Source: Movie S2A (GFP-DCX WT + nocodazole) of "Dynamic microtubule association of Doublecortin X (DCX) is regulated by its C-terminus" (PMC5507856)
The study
The authors use fluorescence recovery after photobleaching (FRAP) in living cultured cells to measure how the microtubule-associated protein DCX exchanges, and test the effects of its C-terminal region, drugs acting on microtubules, and hyperosmotic stress.

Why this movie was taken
It is the nocodazole condition of a set that also has untreated and taxol-treated cells. COS-1 cells (monkey, fibroblast-like, no endogenous DCX) were transfected with full-length DCX tagged with GFP (green) and given 20 µM nocodazole for 2 h to depolymerise microtubules. Single-panel confocal view, 63x objective, 37 °C. The protocol is ten pre-bleach images, a 1 s full-power bleach of a small region, then imaging every 3 s for 60 s. The file has 60 frames, which does not match this simply, so the time per frame is unsure. No clock, scale bar or bleach box is visible in the first and last frames.

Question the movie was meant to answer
After nocodazole, how does GFP-DCX fluorescence in a small bleached region behave over time, how fast and to what extent?

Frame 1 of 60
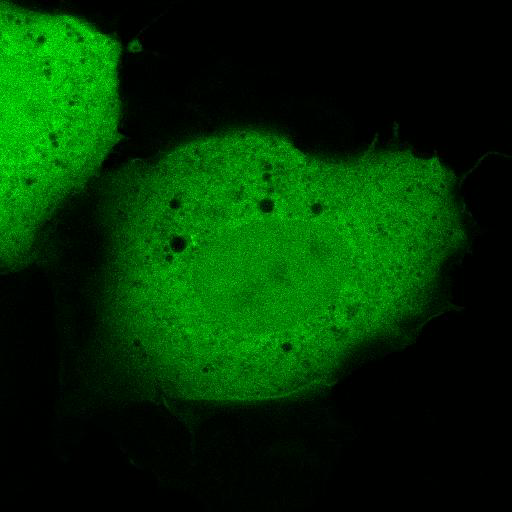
Doublecortin (DCX) normally binds the microtubule wall in the groove between protofilaments and stabilises the polymer, exchanging between the lattice and a free cytosolic pool. These COS-1 cells make none of their own, so all the signal comes from transfected GFP-DCX. Nocodazole binds tubulin and blocks its assembly, so after 2 h the lattice that DCX would occupy should be largely gone, and DCX does not bind unpolymerised tubulin in other work (PMC7726794). The bleach will test what remains: freely diffusing DCX should refill a small spot quickly and completely, whereas DCX held on surviving polymer or other structures should return more slowly or incompletely.

At this starting point the DCX pool looks mostly soluble. GFP-DCX fills the cytoplasm as a fine-grained haze with no microtubule network, though short remnants could hide in it. The exception is a small forked DCX-rich structure at the nuclear edge, beside the largest excluded compartment, about 40% brighter than its surroundings. DCX also appears in the nucleus, only about 5% dimmer than in the cytoplasm around it, with darker patches that are probably nucleoli. Round compartments around the nucleus exclude it, probably vacuoles or lipid droplets. The cell remains spread, with thin peripheral protrusions that may be actin-based filopodia or retraction fibres. Its neighbour is brighter, probably through higher expression, and shows the same diffuse pattern. No bleached region is present yet.

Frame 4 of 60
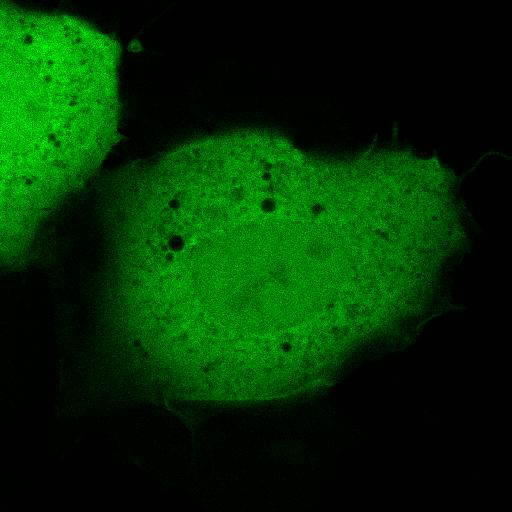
The bleach falls in this interval and opens a deficit in the soluble DCX pool. Between frames 3 and 4, GFP-DCX in the cytoplasm between the nucleus and the protrusion-bearing edge drops by about 17%, while the neighbour and the cytoplasm on the far side of the nucleus stay within about 1% of their starting level.

The deficit is broad and soft-edged instead of a sharp spot: nearly flat at its centre, it fades gradually and still takes several percent from the cytoplasm reaching out to the cell edge. That is what fast diffusion would produce, with bleached molecules spreading and intact ones mixing in during the bleach and before the first image after it, although a wide or out-of-focus bleaching beam could add to the breadth. The deficit stops at the nuclear envelope: nuclear DCX does not fall at all, even on the side facing the bleach, so the nuclear pool does not share in the rapid cytoplasmic mixing.

The large GFP-excluding compartments near the nucleus barely move, while smaller ones shift locally or cross the optical section. The neighbour's small organelles are rearranged most between frames 3 and 4, which fits a longer pause there for the bleach. The outline and protrusions hold, so the cell stays attached.

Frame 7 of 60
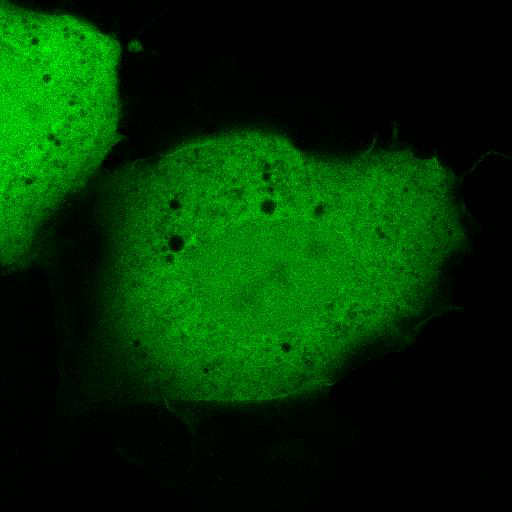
Unbleached GFP-DCX flows back into the depleted cytoplasm at once. Normalised to the far side of the same cell, the centre of the bleached area climbs from 0.84 of its starting level to 0.90 within a single frame, about two fifths of the recovery it will have to make, then flattens near 0.91 through frame 7. The quick first step probably reflects exchange with intact DCX just outside the centre; after that, supply must come from farther away because the cytoplasm around the centre is depleted too.

The deficit widens as it fills. It remains deepest between the nucleus and the protrusions, but its edge is now shallow, as expected for molecules diffusing through a continuous pool and not for a bleached immobile structure. The nucleus keeps its pre-bleach level while this happens beside it, so nuclear pores pass little GFP-DCX over these frames.

The organelles that exclude DCX keep jostling over short distances. An elongated one inside the bleached area, perhaps a mitochondrion, changes its apparent shape and tilt, and several small ones sharpen or fade as they probably cross the optical section. None makes a long, directed run, consistent with the loss of microtubule tracks. The cell edge and protrusions hold still.

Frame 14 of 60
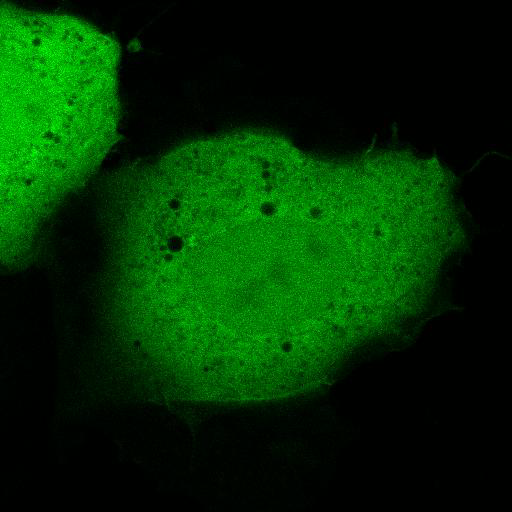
GFP-DCX goes on refilling the bleached cytoplasm, now more slowly. The area between nucleus and protrusions rises from about 0.93 to 0.95 of its starting level, while the cytoplasm on the far side of the nucleus falls from about 0.99 to 0.97. The two are converging: the cell is sharing out one finite pool, so intact DCX from the far side pays for the recovery. This slow phase is therefore probably set by diffusion around the nucleus over the whole length of the cell, and does not need DCX unbinding slowly from polymer to explain it.

Nuclear DCX keeps its pre-bleach level, so the exchange takes place within the cytoplasm.

The small forked DCX-rich structure at the nuclear edge, outside the bleached area, persists while the surrounding haze flickers. Its place and stability suggest the centrosome, whose centrioles resist microtubule-depolymerising drugs in other cells (PMC12704290), perhaps with short surviving microtubules; without a centrosome or tubulin marker this is a guess.

Organelles still only jostle. A perinuclear one drifts slightly toward the nucleus, and one in the neighbour shifts a little, then fades, probably leaving the optical section.

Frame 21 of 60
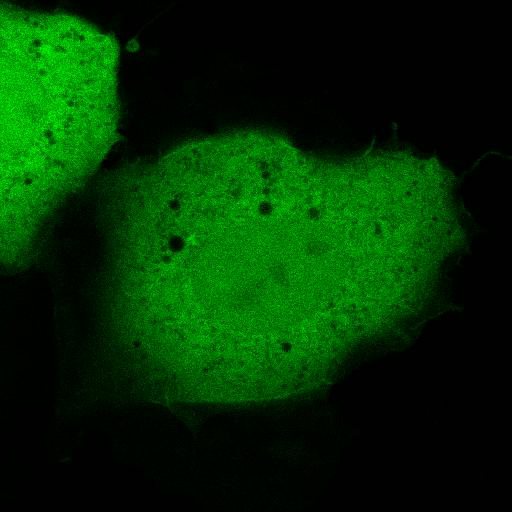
The cytoplasmic DCX pool has nearly evened out. The bleached side reaches about 0.96 of its starting level and the far side has come down to about the same, so almost no gradient is left across the cell. What remains is a small cell-wide loss, the bleached molecules now spread through the cytoplasm. No part of the bleached area stays behind as a dark patch, so little or no DCX there is held in place.

The nucleus has not paid its share. Its DCX stays at the pre-bleach level while the cytoplasm sits about 3% lower, so the two have moved slightly closer in brightness and exchange between them must be slower than mixing within the cytoplasm. At roughly 67 kDa, GFP-DCX should cross nuclear pores slowly unless it is actively carried.

The forked DCX-rich structure keeps its place beside the largest excluded compartment, supporting a lasting local binding site, although persistence alone does not show how fast its DCX molecules turn over.

The organelles continue to shift only locally. One small neighbour of that compartment drops from view, and the nucleolus-like patches change outline. As thin basal margins also become clearer, a slight focus drift probably explains much of this.

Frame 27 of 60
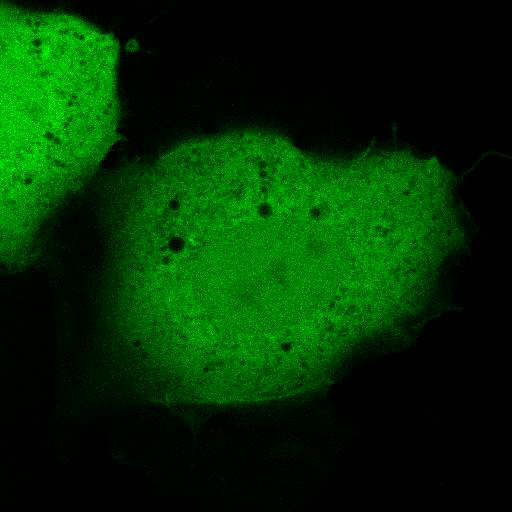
Recovery of GFP-DCX is essentially complete: the bleached side and the far side of the cytoplasm now stand at the same fraction, about 0.97, of their starting levels. Counting from frame 4, the centre of the bleached area has followed a half-time of about four frames, or roughly 12 s if each frame lasts the protocol's 3 s. With the frame interval unsure, only the frame count is firm. The rate describes mixing over a broad depleted area and is not a binding lifetime.

The nucleus alone is unchanged, so GFP-DCX in it still behaves as a separate, slowly exchanging pool.

The forked DCX-rich structure persists at the nuclear edge, so whatever holds DCX there outlasts these frames.

A row of small DCX-excluding organelles above the nucleus keeps its order and spacing with only slight sideways shifts. They may be tethered, perhaps by actin, intermediate filaments or ER, or simply confined by crowded cytoplasm. An elongated dark organelle toward the protrusion-bearing side gives way to several smaller profiles, more likely through movement across the optical section than fission. The nearby rounded one sharpens without travelling far.

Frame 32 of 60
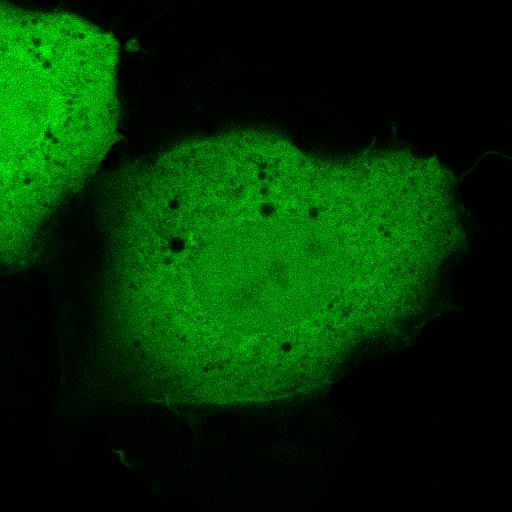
GFP-DCX has reached its new steady state: the formerly bleached cytoplasm can no longer be told from the rest by its brightness, and no filaments return. A levelling-out this complete leaves little room for a DCX fraction held immobile at the bleach site. The forked DCX-rich structure still sits beside the largest excluded compartment, slightly fainter at the end but within its earlier flicker.

The clearest change is now outside the thick cell body: a short, kinked DCX-containing process goes from barely visible to distinct over the last few frames. It lies at the border of a very faint, thin sheet that extends beyond the lower margin, so it is probably that sheet's edge folding or ruffling up into the optical section; a filopodium or retraction fibre is also possible. Such a fold could hold soluble DCX without any microtubules, so DCX gathering there is not needed to explain it.

Several small DCX-excluding organelles sharpen in the row above the nucleus, and those in the neighbour form a clearer short chain. Local jostling plus slight focus drift explains this without directed transport.

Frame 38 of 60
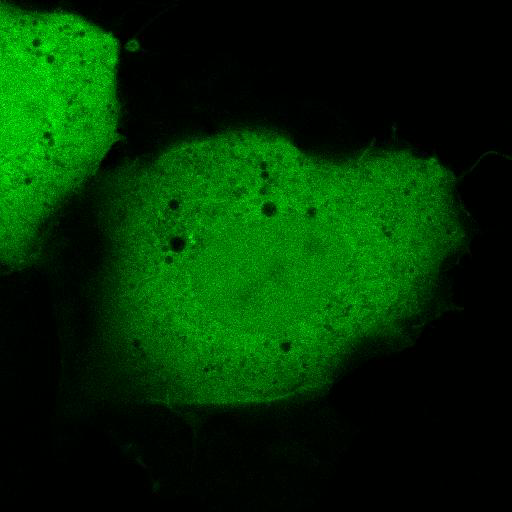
GFP-DCX stays in its recovered steady state, with bleached and unbleached cytoplasm level to within about 1% and no filament network returning. The nucleus still holds its pre-bleach level, so over this stretch too it has not measurably exchanged DCX with the slightly depleted cytoplasm. The forked DCX-rich structure at the nuclear edge is again distinct after its slight fading, so that dip was not lasting release of DCX.

The kinked process at the edge of the thin sheet is brightest early in the interval, changes its bend and tilt, folds nearly flat, then is almost gone in the last frame, leaving faint traces. So quick a rise and fall, at a border that otherwise stays put, fits a membrane ruffle or flexible fibre passing through the optical section better than growth or gradual DCX build-up, though fast retraction cannot be excluded. If it is a ruffle, the cell's actin-driven edge is still active without a microtubule network. A fine protrusion on the upper margin also straightens, while the cell outline holds.

The organelles above the nucleus keep their row, shifting by less than their own spacing. In the neighbour, a small chain resolves into fewer profiles, more likely by jostling through the section than by fusion.

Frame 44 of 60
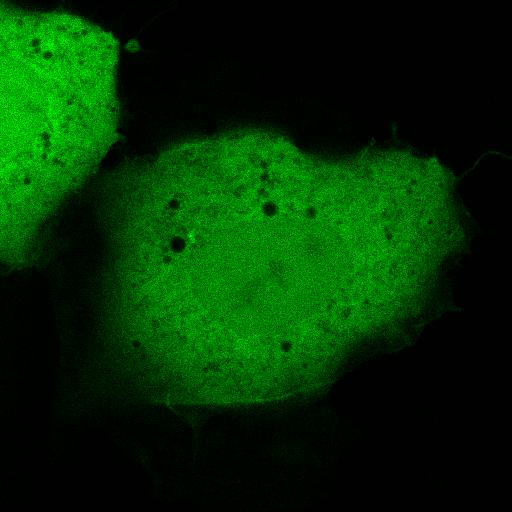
GFP-DCX remains evenly spread and mostly soluble; no second bleach occurs and no filaments return. A faint, soft-edged dimmer area under the upper margin, toward the neighbour, becomes noticeable from about the middle of the interval. It differs from the surrounding cytoplasm by only a few percent, lies far from the bleached region, and stands out partly because cytoplasm next to it, beside the organelle row, becomes brighter. It is therefore more likely uneven or organelle-crowded cytoplasm entering the optical section than any local loss of DCX.

The forked DCX-rich structure flickers but stays beside the largest excluded compartment, consistent with a stable binding site.

Beside the lower nuclear edge, irregular organelles that exclude DCX, possibly mitochondria, keep changing their apparent shape and grouping, while the large round compartments hardly move. This again fits local agitation plus motion through the section, without directed runs. The straightened upper protrusion becomes bent and less distinct again, so its straightening was a reversible flexing.

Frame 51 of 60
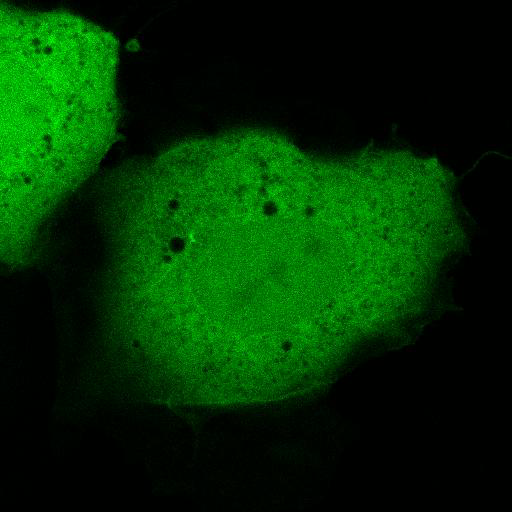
The GFP-DCX pool remains mostly soluble and level across the cytoplasm, with no trace of the bleach left. The faint dim area under the upper margin neither deepens into a spot nor spreads and fills as the bleached area did, which again favours uneven cytoplasm.

One qualification to a filament-free cell: a faint, straight DCX-rich streak lies in the cytoplasm beside the nucleus, below the forked structure, and holds its place through the interval. A fainter line could already be picked out there from about frame 27, so it is becoming clearer, not appearing from nothing. It could be a nocodazole-resistant microtubule or small bundle, perhaps protected by DCX, which stabilises microtubules in other work (PMC7726794). A membrane fold or a gap between organelles could look similar, and without a tubulin marker this stays open. If it is polymer, it holds only a small fraction of the DCX in view, in keeping with the nearly complete recovery at the bleach site.

The forked structure persists. The large organelles hold their places, while a small one on the protrusion-bearing side of the nucleus fades at the end, probably leaving the optical section.

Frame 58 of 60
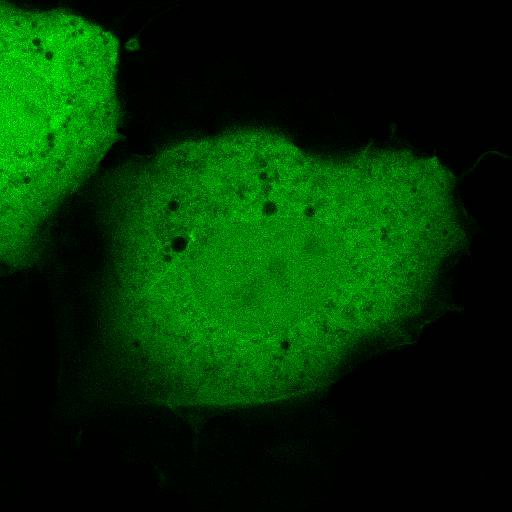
Most GFP-DCX is still soluble and evenly shared through the cytoplasm, and the nucleus still stands at its pre-bleach level against a cytoplasm about 2% below it. Mixing within the cytoplasm was therefore finished many frames ago, while exchange across the nuclear envelope has yet to show.

A small part of the pool looks structurally held. The straight DCX-rich streak beside the nucleus is present throughout and points back toward the forked structure at the nuclear edge. That alignment strengthens the guess of a nocodazole-resistant microtubule or thin bundle near the centrosome. It is no stronger than in the preceding frames, so nothing here shows growth, and a membrane fold is still possible.

In the neighbour, patches of cytoplasm beside the nucleus look slightly brighter from about mid-interval. The change is only about a percent where it can be measured, and the organelles nearby also change in sharpness, so a shift in optical section explains it better than local DCX enrichment.

The largest excluded compartment edges slightly toward the forked structure, within the range of earlier jostling. Faint processes reappear outside the lower margin, at the border of the thin sheet, consistent with flexible edges moving back into the section.

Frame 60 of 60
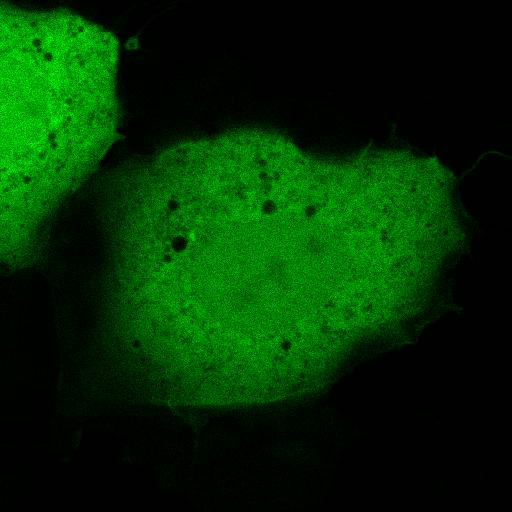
GFP-DCX ends the movie as a mostly soluble pool that has fully redistributed. The cytoplasm near the protrusions, bleached by about 17% at frame 4, ends level with the rest of the cytoplasm, a few percent below the start because bleached molecules have been shared out across the cell. That is the behaviour expected of DCX set free from microtubules, with no sizeable immobile fraction. The nucleus ends without a matching loss, so its pool has remained largely separate.

The straight DCX-rich streak beside the nucleus is clear one frame before the end and looks fainter and broken in the last, though an elevated line can still be picked out in its place. The nuclear rim also becomes harder to see and small excluded organelles gain or lose contrast, so a slight focus change explains the fading better than depolymerisation. Its identity as a resistant microtubule stays unproven. The forked structure looks more compact but keeps its place and brightness, leaving it the most lasting sign of locally held DCX. The organelles still only jostle, and the cell stays spread.

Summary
Doublecortin (DCX) normally divides between the microtubule lattice and a soluble pool. These COS-1 cells had 2 h in nocodazole, which blocks tubulin assembly, so DCX should have lost most of its binding sites. GFP-DCX behaves accordingly: it fills cytoplasm and nucleus as a haze with no filament network. Three frames precede the bleach. At frame 4 the cytoplasm between the nucleus and the protrusion-bearing edge is about 17% dimmer in a broad, soft-edged area, and it refills until, by about frames 15–27, it is level with the rest of the cytoplasm. If every frame lasted 3 s, the file would span about 3 min, but the timing is unsure.

A small forked DCX-rich structure at the nuclear edge persists from frame 1 to the end. A faint straight streak beside the nucleus can be picked out from about frame 27, is clearest between about frames 45 and 59, and looks broken in frame 60. Organelles that exclude DCX jostle without long directed runs, consistent with lost microtubule tracks. A kinked process at the edge of a thin sheet outside the cell body is distinct from about frame 31 and nearly gone by frame 38. The cell stays spread.

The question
The movie answers it in frames, less surely in seconds. Relative to the far side of the same cell, the centre of the bleached area falls to 0.84 at frame 4, is back to 0.90 one frame later, then climbs more slowly to about 1.0. A single exponential gives a half-time of about 4 frames (3.7–5, depending on area and reference), roughly 12 s if the 3 s interval holds. Recovery is nearly complete, so no sizeable immobile DCX fraction is seen. Meanwhile the far cytoplasm falls from 0.99 to 0.97 relative to the neighbour, so the slow phase is probably diffusion of one finite pool through the cell and not release from polymer. The shallow, wide deficit already present at frame 4 suggests much mixing before the first image, so the measured half-time describes cell-scale mixing and may miss the fastest exchange.

In the untreated companion movie the first post-bleach image shows a deeper and narrower loss (about 38% at its centre), and it also refills almost fully. A deeper, narrower hole fits slower spreading when microtubules are present, but with one cell each and bleach settings unknown this is only suggestive. Its shorter fitted half-time, about 1.5 frames, cannot be compared directly because the depleted areas differ in size. Bleach coordinates, true frame times and more cells would be needed.

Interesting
First, nuclear GFP-DCX did not follow the bleach. It stayed within about half a percent of its starting level, relative to the neighbour, while the cytoplasm settled 2–3% lower, so the nuclear pool exchanges slowly, if at all, on this scale. I am fairly sure of this, though the expected loss is small. It speaks weakly against free cleaved GFP, which should cross pores more easily than the 67 kDa fusion. The untreated companion's nucleus is clearly dimmer than its cytoplasm, while here the two are nearly equal, so microtubule loss may let DCX enter, although cell-to-cell variation is possible. In glioma cells DCX has an importin-dependent nuclear localisation signal (PMC7017634). A blot for free GFP, import and export inhibition, and nuclear photobleaching would separate these.

Second, the forked structure may be the centrosome with nocodazole-resistant microtubules, and the streak, which points toward it, a surviving microtubule or bundle. I am moderately sure that something holds DCX at the fork, but unsure of its identity and less sure of the streak. Co-labelling with γ-tubulin, tubulin and acetylated tubulin would test this, and bleaching the fork itself would show whether its DCX turns over.

Third, the row of small organelles above the nucleus largely keeps its order while jostling. Actin, intermediate filaments or ER might tether it, or crowding confine it; I have low confidence in tethering. Organelle markers, tracking, and latrunculin added to nocodazole would test it.

